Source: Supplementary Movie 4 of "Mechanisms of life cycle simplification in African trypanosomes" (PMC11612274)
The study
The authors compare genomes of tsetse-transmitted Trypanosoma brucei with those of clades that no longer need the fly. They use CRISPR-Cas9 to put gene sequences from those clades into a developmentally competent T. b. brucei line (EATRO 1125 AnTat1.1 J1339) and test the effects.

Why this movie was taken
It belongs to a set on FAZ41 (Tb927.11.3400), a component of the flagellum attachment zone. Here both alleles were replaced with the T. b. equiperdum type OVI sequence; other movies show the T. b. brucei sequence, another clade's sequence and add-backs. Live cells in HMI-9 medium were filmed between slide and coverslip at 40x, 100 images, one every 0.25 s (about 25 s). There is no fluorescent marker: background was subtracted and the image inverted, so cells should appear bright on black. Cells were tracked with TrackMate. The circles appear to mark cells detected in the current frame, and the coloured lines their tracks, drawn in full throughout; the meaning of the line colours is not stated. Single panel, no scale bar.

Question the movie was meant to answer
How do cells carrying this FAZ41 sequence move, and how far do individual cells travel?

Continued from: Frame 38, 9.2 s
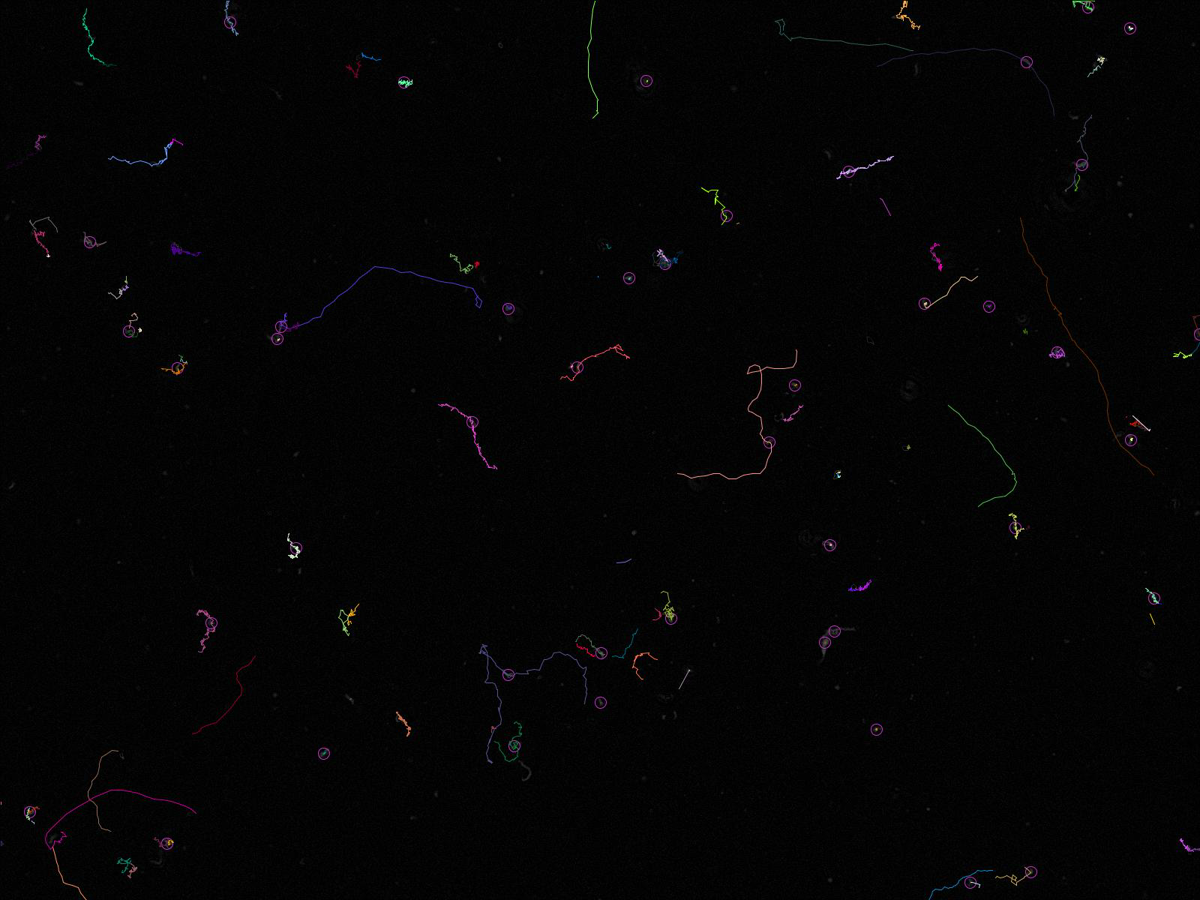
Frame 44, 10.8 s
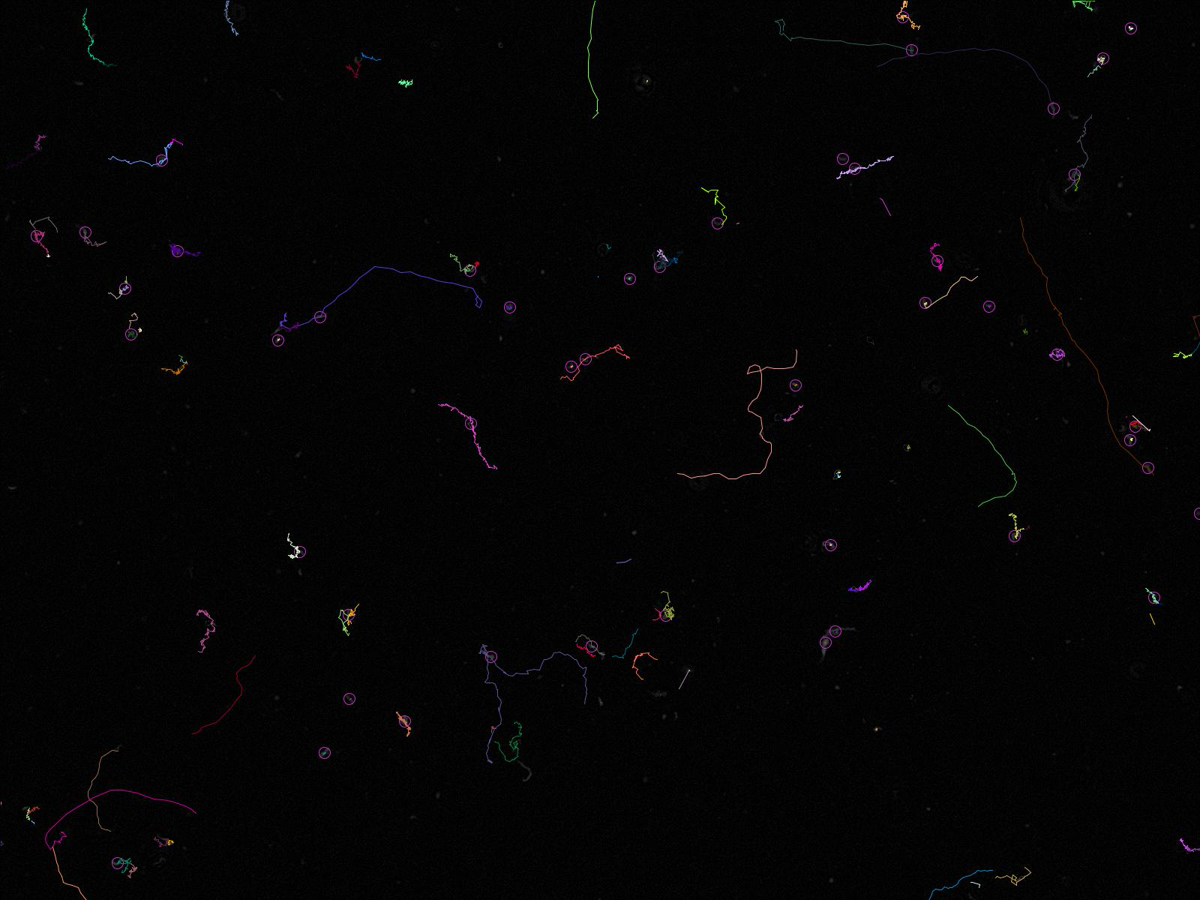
These trypanosomes turn in two different ways here. The cell near the top rounds the steep part of its arc with little loss of pace, so its forward drive probably stays dominant while the beat steers it or the body's shape bends its course. The cell right of centre stays almost stalled after its sharp bend, inching forward until detection drops out at 10.8 s. The cell below the centre advances unevenly, with one larger step between 9.8 and 10.0 s and little before or after, as expected if thrust is intermittent.

Another cell's run becomes trackable left of centre. It did not start at the cluster there: an elongated cell came into focus beside it by about 9 s, swam past a fixed object and a wobbling cell, and emerged by 9.8-10.0 s at a speed close to that of the arc swimmer. The wobbling cell stays behind, bending in place. The runner was therefore already swimming rather than switching from wobbling to forward beating. The lower-left swimmer remains stalled, folding at the end of its track. Forward propulsion remains available with the replaced FAZ41, though only some cells sustain it.

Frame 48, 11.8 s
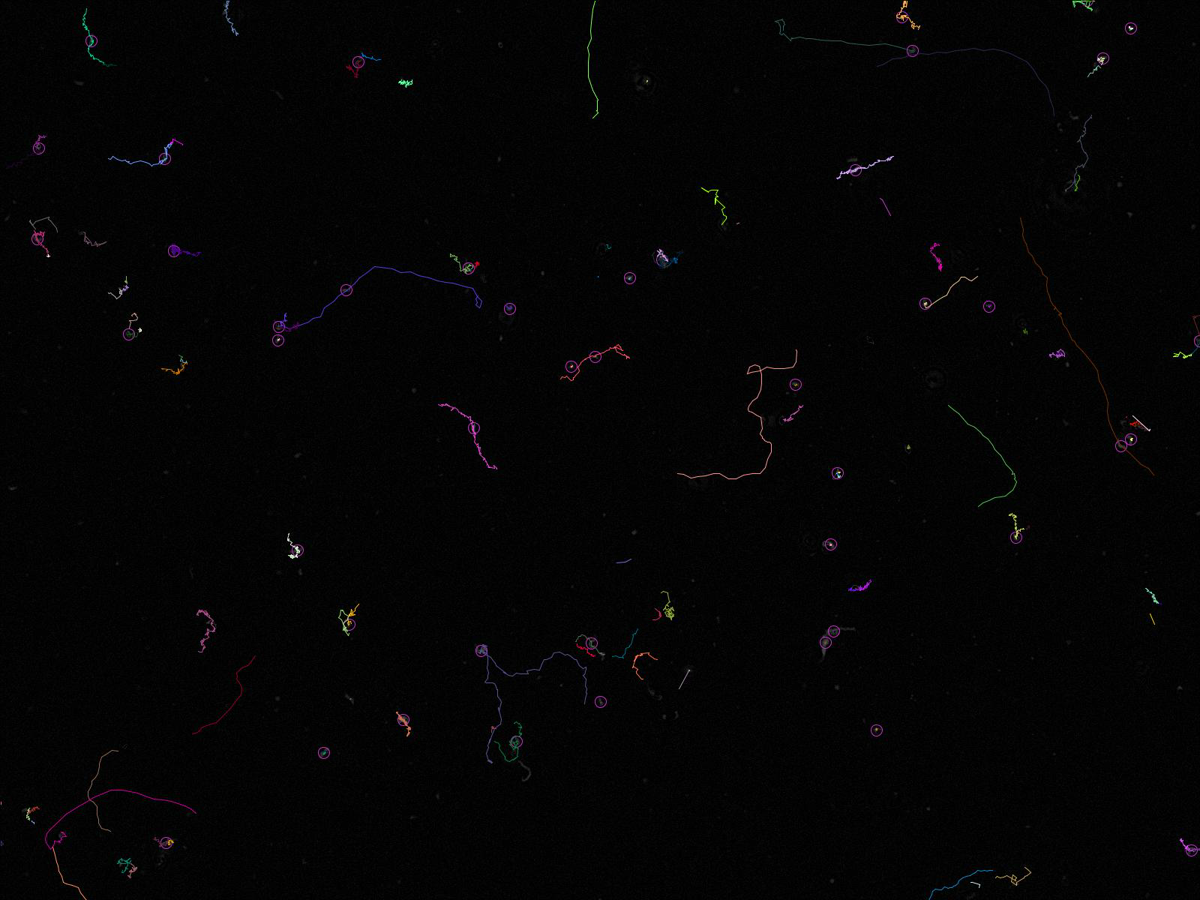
Another trypanosome, recently come into focus near the right edge, shows directed swimming. It heads steadily toward and past a small, bright, motionless object, and despite one missed detection at 11.2 s it keeps its heading. Its pace roughly matches that of the runner left of centre, which continues its straight run away from the cluster on a different heading. The two markers back at the cluster at 11.8 s are the fixed object and the wobbling cell that the runner passed.

Other cells pause at turns. The cell below the centre reaches a sharp corner at about 11.0 s and hardly moves afterward. The cell right of centre is detected again at 11.0 and 11.2 s, still creeping just past its bend, so its dropout was not a departure. Reorienting through base-to-tip waves could explain both pauses, as could drag from the glass. The arc swimmer's track ends after 11.0 s, but the cell blurs out of focus and moves on, so lost detection again does not mean lost propulsion.

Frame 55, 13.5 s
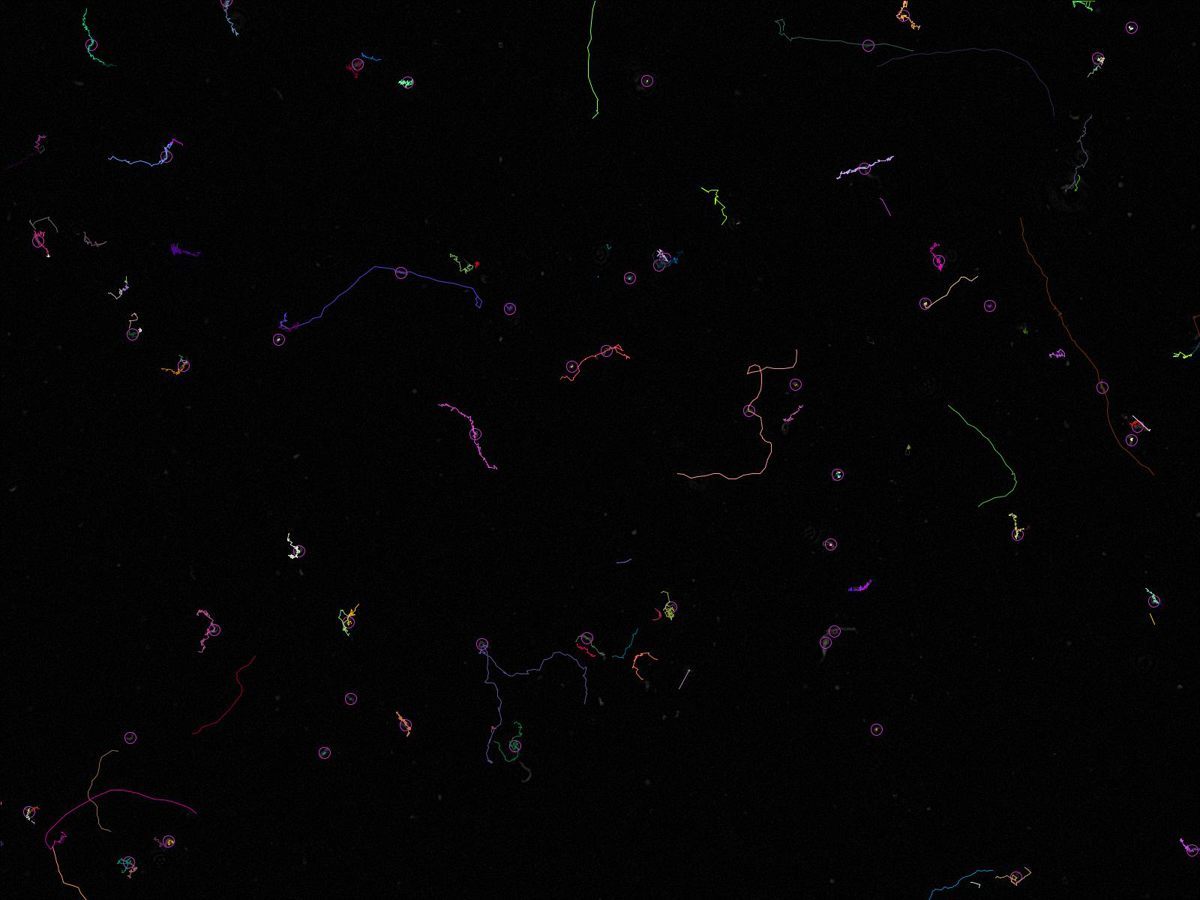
Three trypanosomes now sustain directed swimming on three different headings, so each is propelling itself. The runner left of centre climbs to the crest of its route, bends over it and continues down the far side. It holds its pace through the turn despite a missed detection at 13.0 s. The cell near the right edge advances at every step at about the same pace, leaving the bright, motionless cell behind. A third, near the top, barely moves at first and then picks up pace along a nearly straight path. It lies too far from where the arc swimmer's track ended to be that cell.

The cell below the centre instead remains at its sharp corner, shifting only slightly. It has now been stalled for over two seconds, longer than a brief reorientation would probably need, so prolonged mixed or reversed beating, or contact with the glass, fits better. A gentle bend without slowing suggests that the runner steers while tip-to-base waves continue, something this FAZ41 replacement still permits.

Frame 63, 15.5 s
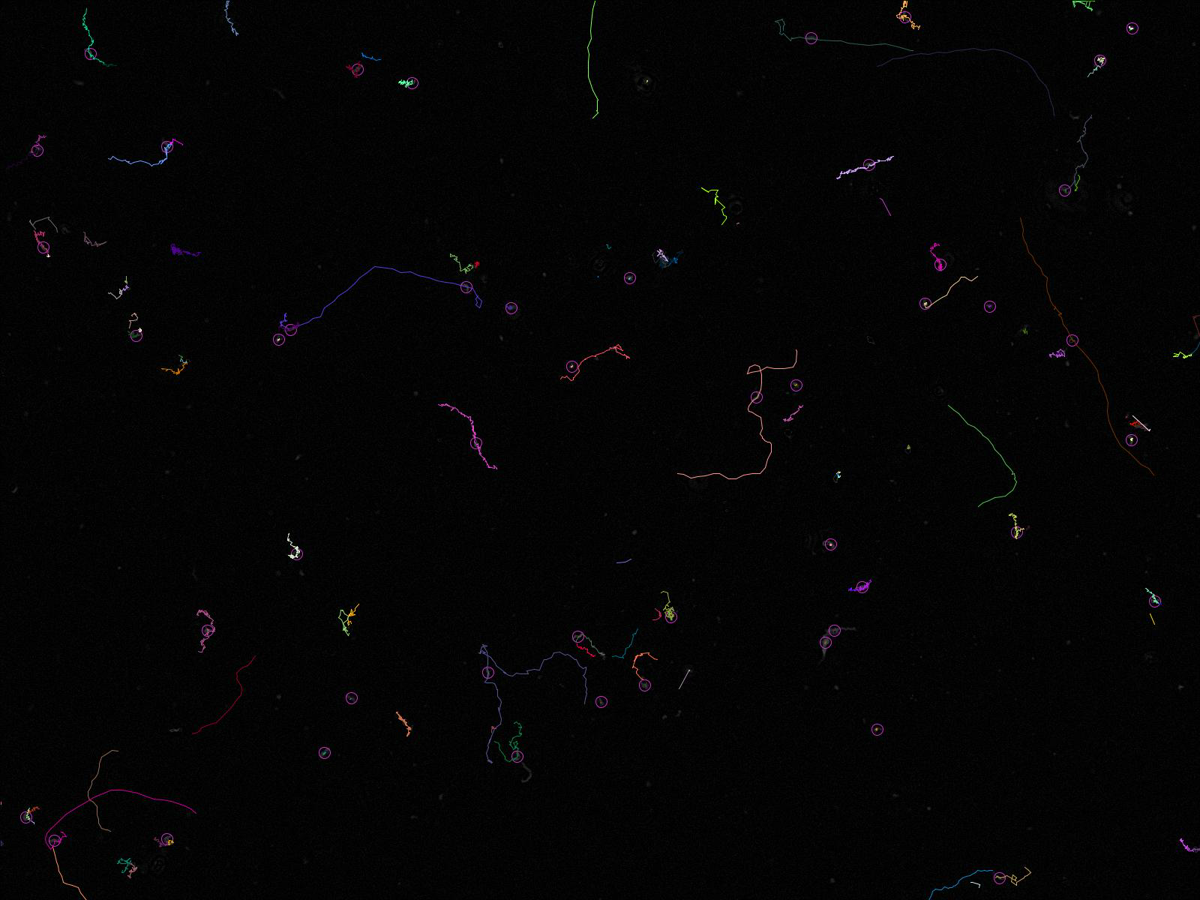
The long-stalled trypanosome below the centre regains propulsion. It stays at its sharp corner until about 14.5 s, then advances at each detected step, heading away at a steep angle to its approach. A stall of about three and a half seconds ending in a new heading fits reorientation by base-to-tip or mixed waves, followed by a return to tip-to-base beating. This supports reorientation more than my last note did, although release from the glass would look similar. Its recovery also shows the stall was not permanent loss of motility.

The lower-left swimmer recovers too: though rarely marked, it straightens, leaves the end of its old track and swims off on a new heading. The runner left of centre keeps its pace down the far side of its route despite a missed detection at 15.2 s, and the cell near the top advances evenly. The swimmer near the right edge slows over the last half second. The cell right of centre inches forward until 15 s, then begins to pick up. With the replaced FAZ41, trypanosomes can thus stop, turn and restart, so a brief view may miss their ability to travel.

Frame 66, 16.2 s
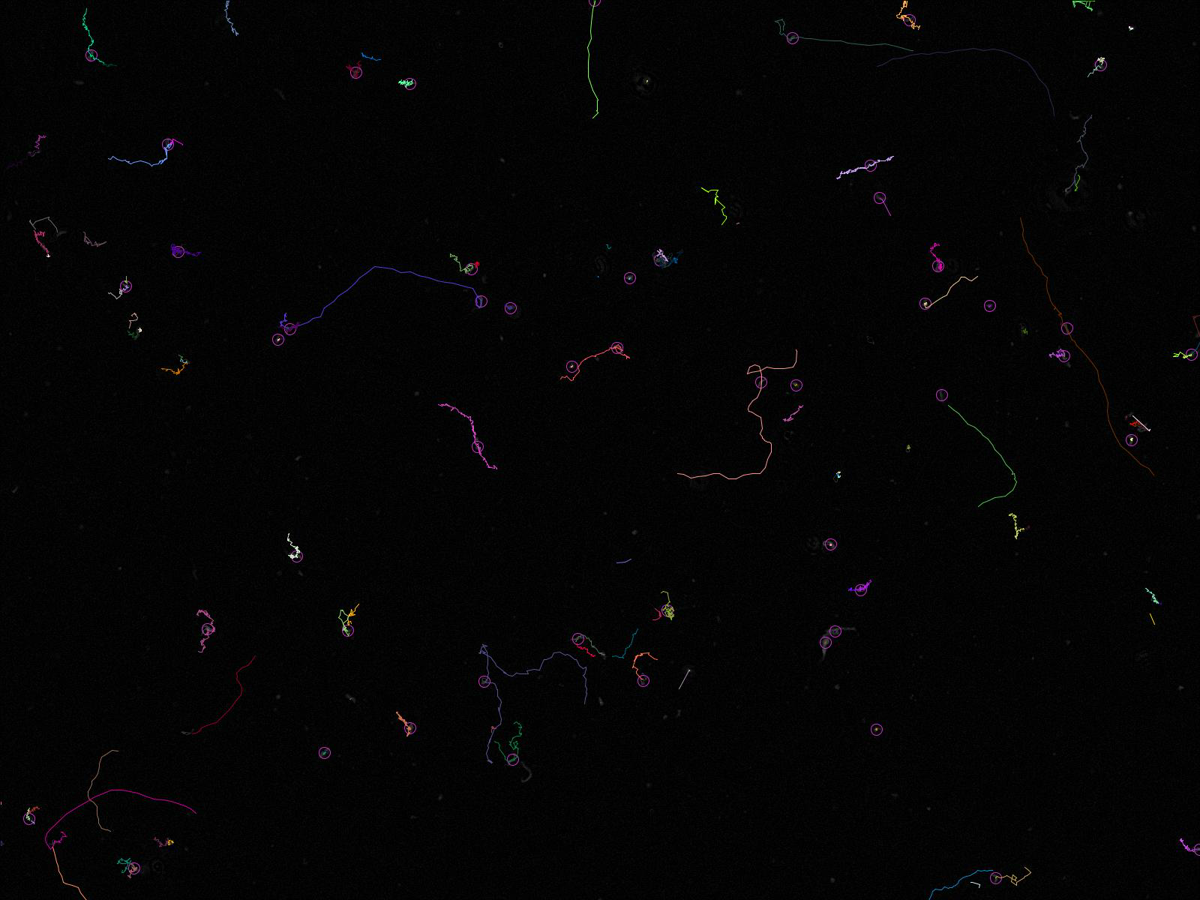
Several trypanosomes are changing gear rather than running evenly. The swimmer near the right edge hardly moves at first, then starts forward again on the same heading, as a lapse in net thrust would allow without the cell reorienting. The runner left of centre swings steeply onto a new course without stopping, so it probably steers while tip-to-base waves continue. The cell below the centre has restarted but only creeps, so its recovery from the long stall is weak so far. The cell near the top keeps advancing, and the one right of centre has left its creep and swims at close to its earlier pace.

Other cells come back into view. One new cell appears at the top edge. The faint body near the end of a long track right of centre is the upper-right swimmer, which had blurred far out of focus and is now sharpening again, and the faint body at lower left is the lower-left swimmer after its stall and restart. Trypanosomes thus keep moving, and change depth, while unmarked, so recorded paths split one journey into separate tracks in this FAZ41 line.

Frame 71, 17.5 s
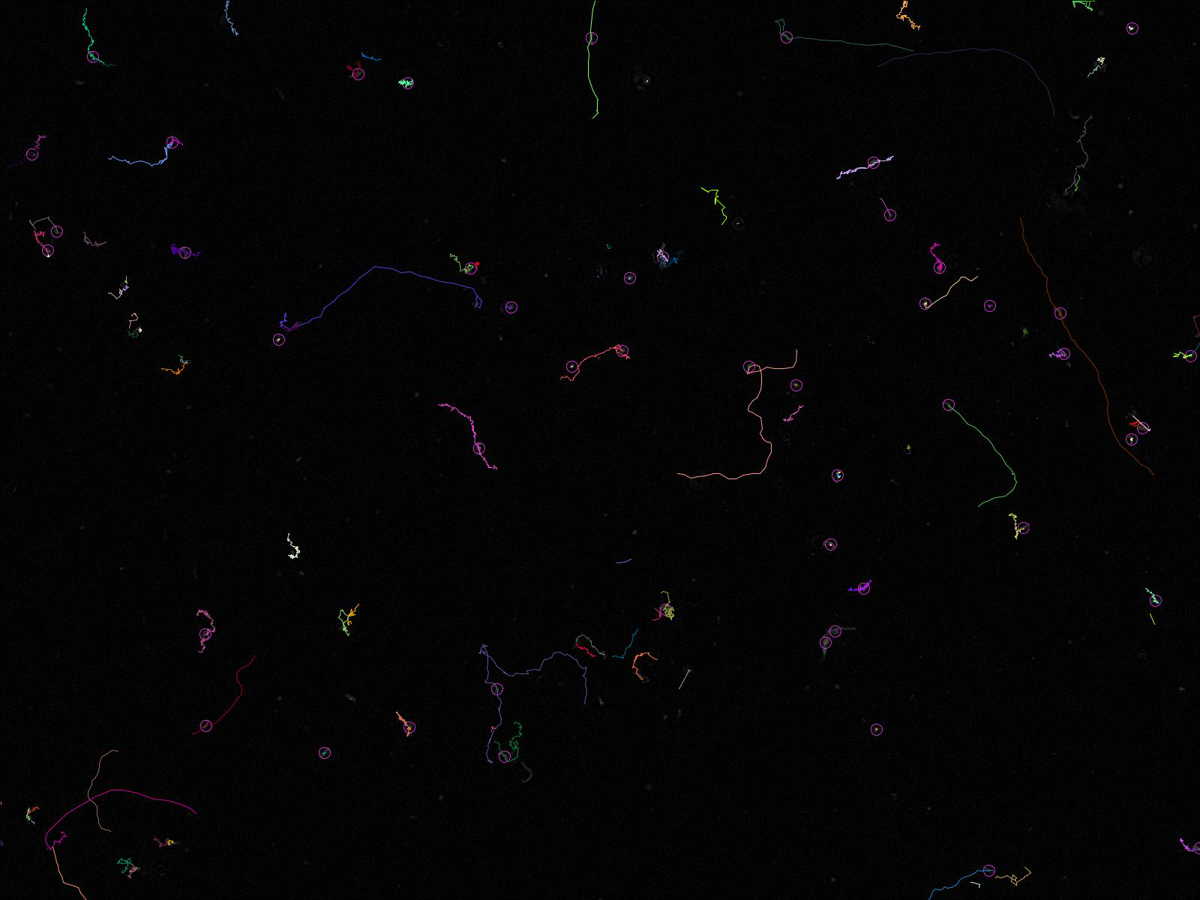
Directed propulsion changes hands among these trypanosomes, with some swimmers losing net thrust while others gain ground. The runner left of centre almost stops after its steep turn and then drops out of detection by 17.5 s, so that turn, which I read as uninterrupted steering, was instead followed by a stall. The cell near the top only jitters, and the swimmer near the right edge advances until 17.0 s, then holds. Mixed or reversed waves could cancel thrust in each, though glass contact or leaving focus remain possible.

The cell at the top edge, by contrast, swims steadily inward, and the recovered lower-left swimmer moves along its new track. The upper-right swimmer is back in focus and sets off again. The cell right of centre keeps its recovered pace and begins to round a loop, so its long slow phase was reversible. The cell below the centre still creeps. With the replaced FAZ41, forward swimming thus looks episodic in individual cells rather than restricted to a fixed motile subset.

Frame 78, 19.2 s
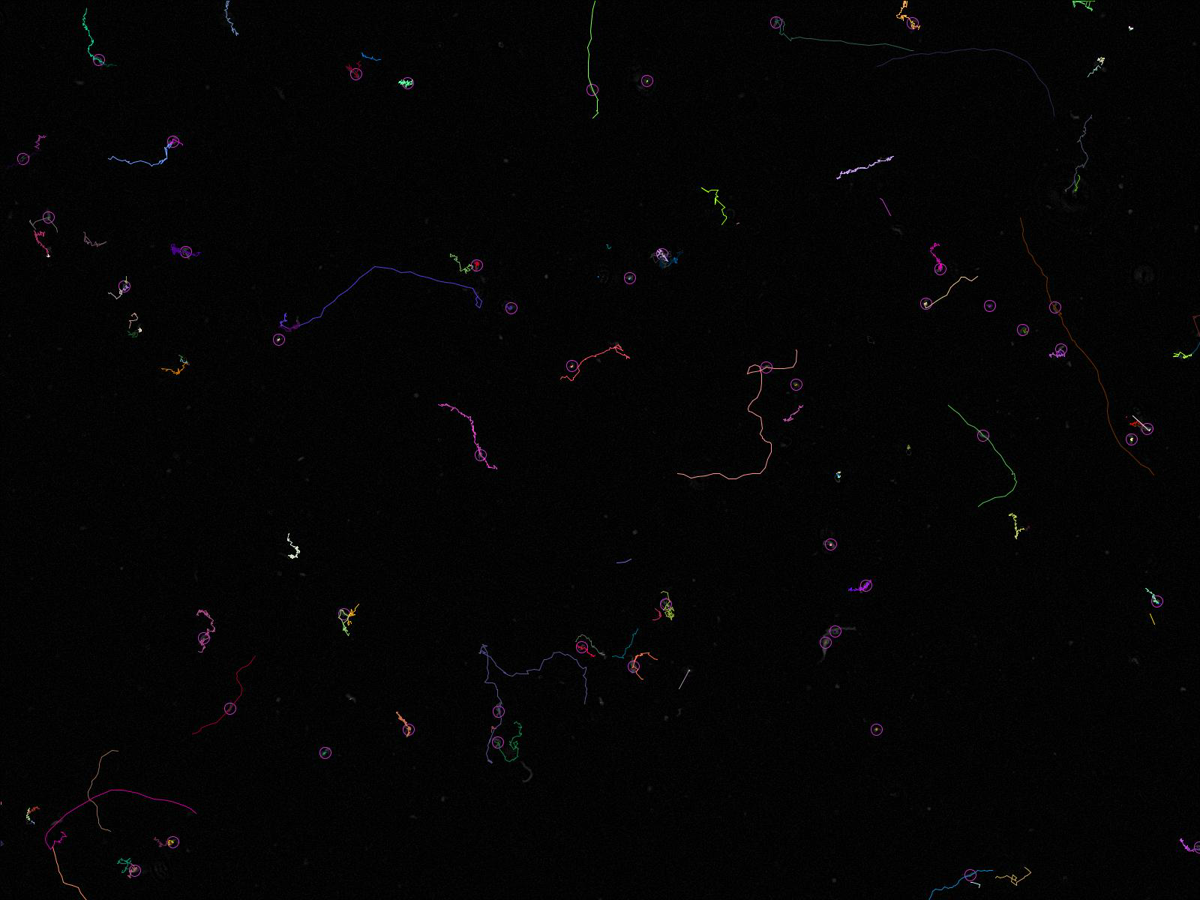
Forward propulsion now rests on one new arrival and several returning trypanosomes. The cell from the top edge keeps swimming inward, and the upper-right swimmer, now tracked as a faint cell farther right of centre, advances steadily at nearly the same pace. The lower-left swimmer gains ground more slowly, on another heading and through missed detections. Such sustained headings suggest that tip-to-base waves dominate in these cells. The cell near the lower-left corner, which had wobbled in place since about 8.5 s, begins to leave its tangle after 18.5 s.

The looping cell pauses until about 18.8 s, then crosses its old path and moves away. Brief reversed or mixed beating followed by renewed forward waves could explain this, as could transient drag on the glass. The former runner left of centre is detected again at its turn, still making no headway, so its dropout at 17.5 s was not a departure. The swimmer near the right edge barely shifts, while the cells below the centre and near the top creep. With the replaced FAZ41, restarting after a pause is possible but not synchronized, and pauses last from about one second to ten.

